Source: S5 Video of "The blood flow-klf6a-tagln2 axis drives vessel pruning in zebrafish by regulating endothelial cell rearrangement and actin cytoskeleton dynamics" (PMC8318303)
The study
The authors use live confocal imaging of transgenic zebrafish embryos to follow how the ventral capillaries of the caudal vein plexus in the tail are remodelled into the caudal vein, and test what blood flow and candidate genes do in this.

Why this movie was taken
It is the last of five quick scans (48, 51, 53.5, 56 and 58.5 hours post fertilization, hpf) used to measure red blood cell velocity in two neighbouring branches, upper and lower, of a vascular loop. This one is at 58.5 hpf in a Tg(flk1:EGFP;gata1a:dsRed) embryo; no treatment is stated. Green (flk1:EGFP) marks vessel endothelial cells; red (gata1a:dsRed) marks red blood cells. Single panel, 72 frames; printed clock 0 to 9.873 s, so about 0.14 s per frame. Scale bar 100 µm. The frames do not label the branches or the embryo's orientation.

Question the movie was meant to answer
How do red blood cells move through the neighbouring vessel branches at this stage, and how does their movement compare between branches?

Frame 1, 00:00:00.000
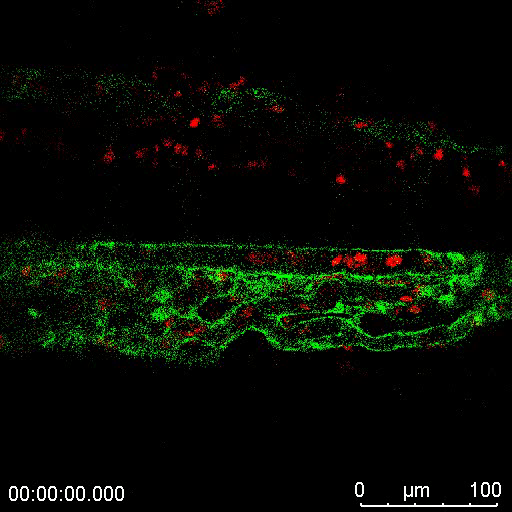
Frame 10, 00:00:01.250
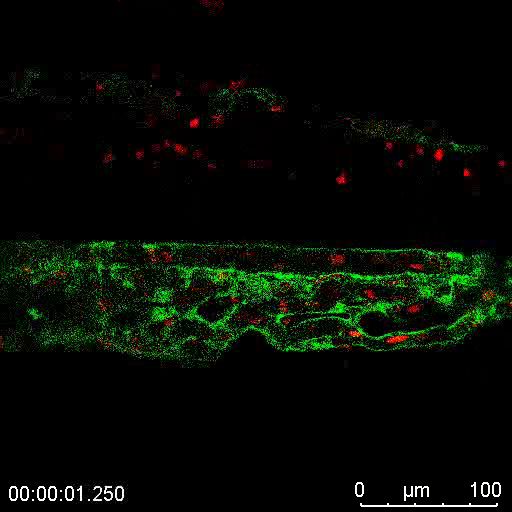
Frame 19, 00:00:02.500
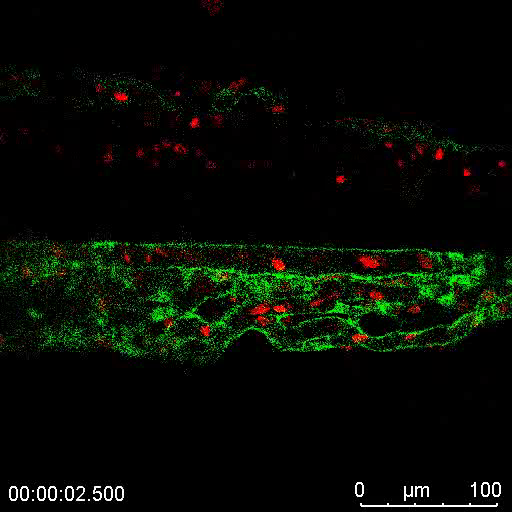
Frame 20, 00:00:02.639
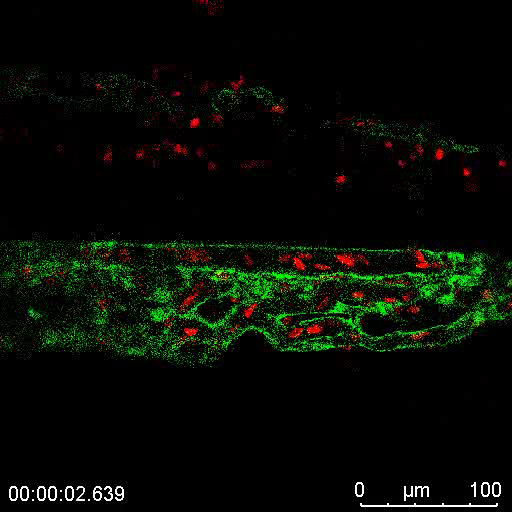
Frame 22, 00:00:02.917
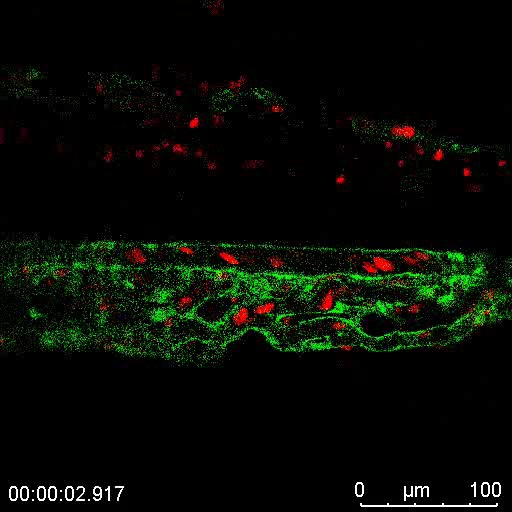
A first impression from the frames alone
Ventral branch keeps its endothelium and perhaps a slit-like lumen but carries no red cells. In the frames, gata1a:dsRed cells repeatedly pass dorsal to the slit and none is seen ventral to it, while the flk1:EGFP walls ventral to it stay bright. My earlier counts, on scans that appear to show the same tail, gave moving cells ventral to the slit in 34, 12, 1, 0 and 0 of 72 frames from 48 to 58.5 hpf. That suggests red cell traffic stopped by about 53.5 hpf and the branch persisted for at least 5 hours. Flow-guided pruning is established in other vessels. The inference is that this is a long intermediate stage in which the branch excludes cells before its endothelium leaves or fuses with the dorsal wall. An opening too small for red cells but still passing plasma would leave a shear signal, so loss of red cells and loss of flow could be separate steps.

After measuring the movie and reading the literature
Dying vessel branch empties of red blood cells
In one fish tail vein loop, the outer branch gradually loses its red blood cells while its walls are still there, which the source paper already plots as part of normal vessel pruning.

Untestable here, first: no marker shows plasma, each scan appears to be a single plane, and only one loop is available. Whether plasma and a shear signal persist in the branch is therefore unknown.

What is seen is simple. The loop has an upper branch and a ventral lower branch separated by a short slit. At 48 hpf red cells pass on both sides. At 56 and 58.5 hpf a red cell is found in the lower branch in 0 of 72 frames each, and in the upper branch in 37 of 72 each. The full lower series is 22, 15, 1, 0, 0. My first regions were drawn after seeing the red maps, so I repeated the count with regions set from the vessel walls; both give the same fall. Bands of equal height catch cells in the upper branch and none below.

Some measurements pull the other way. Mean red in the lower region does not go to zero. At 53.5 hpf I find a cell in only 1-2 of 72 frames, while Fig 2C still shows streaks, so one scan can under-count. The published lower diameter rises between 51 and 53.5 hpf, so loss of red cells does not simply follow narrowing.

The walls outlast the cells. At 58.5 hpf a dark gap remains at one end of the lower branch, and a bright endothelial mass fills most of the middle. That this mass plugs the branch is inferred. The cell-free walled stage in these movies covers 56 to 58.5 hpf, 2.5 h; the first reader's 5 h starts from a scan that still has a cell.

The source paper reports this from the same videos. It marks lack of flow at 56 and 58.5 hpf with the branch still visible, plots a lower diameter of about 7-8 um at 58.5 hpf and zero at 73.5, and plots lower red-cell velocity as zero from 56 hpf. Its stack-based figure makes hidden passage in another plane unlikely, though I could not test that in the movies.

The further idea, that losing red cells differs from losing flow, is also in print. PMC8220266 shows red-cell depletion followed by stenosis and regression in the zebrafish caudal vein plexus and argues for plasma skimming over size exclusion. Earlier work shows weak perfusion before pruning in the eye and pruning with or without a kept lumen.

Nothing new is shown. What is left is a question a plasma tracer could answer in this branch, so I score it low.

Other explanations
1) Cells pass in another focal plane: about 5%. The movies cannot test it, as each appears to be one plane. Against: Fig 2C, which by Methods should come from stacks with 1.5 um steps, shows no red streaks in the lower branch at 56 and 58.5 hpf. But at 53.5 hpf that figure still shows streaks there, while I find a cell in only 1-2 of 72 frames, so sparse traffic or plane can make the scan under-count.
2) Slit is a wall fold or pillar and not a space between two branches: about 3%. Against: cells pass on both sides at 48 and 51 hpf. A small mesh closing by merging stays possible as an end route.
3) Detection artefact: about 1%. Against: two region methods, three thresholds and four size limits agree.
4) Plasma still flows in the cell-free branch: untested, about 40% as a sub-state. For: an open gap at one end and walls apart. Against: narrow part nearly filled.

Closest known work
Nearest: PMC8318303 (source, opened): same videos, same result; it does not separate plasma from red-cell flow.
Nearest outside it: PMC8220266 (opened): zebrafish caudal vein plexus at 48-72 hpf, intermittent and complete red-cell depletion, then stenosis and regression; plasma skimming proposed and size exclusion argued against, from mouse retina models. Same tissue and order. Left as new: nothing shown; only an untested question of plasma flow in this one branch.
PMC3795766 (opened): weakening, minimal perfusion before pruning in an eye vessel.
PMC4401649 (opened): subintestinal vein pruning with lumen lost first or kept.
PMC10706262 (opened): caudal plexus pillars and meshes; lumen closes after flow stops, then cells retract.
PMC4401640 (search hit, a check, not opened).

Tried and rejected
Hand-drawn regions were chosen after seeing red maps, so they were repeated with regions set from green walls: same fall. Size limits 4-15 px, thresholds 70-140, equal-height bands and a repeated-frame check were run. Mean red was rejected as a measure because it does not separate cells from noise; it does not fall to zero. The first reader's 34, 12, 1, 0, 0 has the same shape as mine but its first value depends on the region; 'stopped by about 53.5 hpf' should read nearly stopped (1-2 of 72 frames; the paper measured 2 cells), stopped at 56, so the cell-free, walled stage seen here spans 2.5 h, not 5. Not possible here: plasma flow, 3D shape, cell tracking of endothelium.

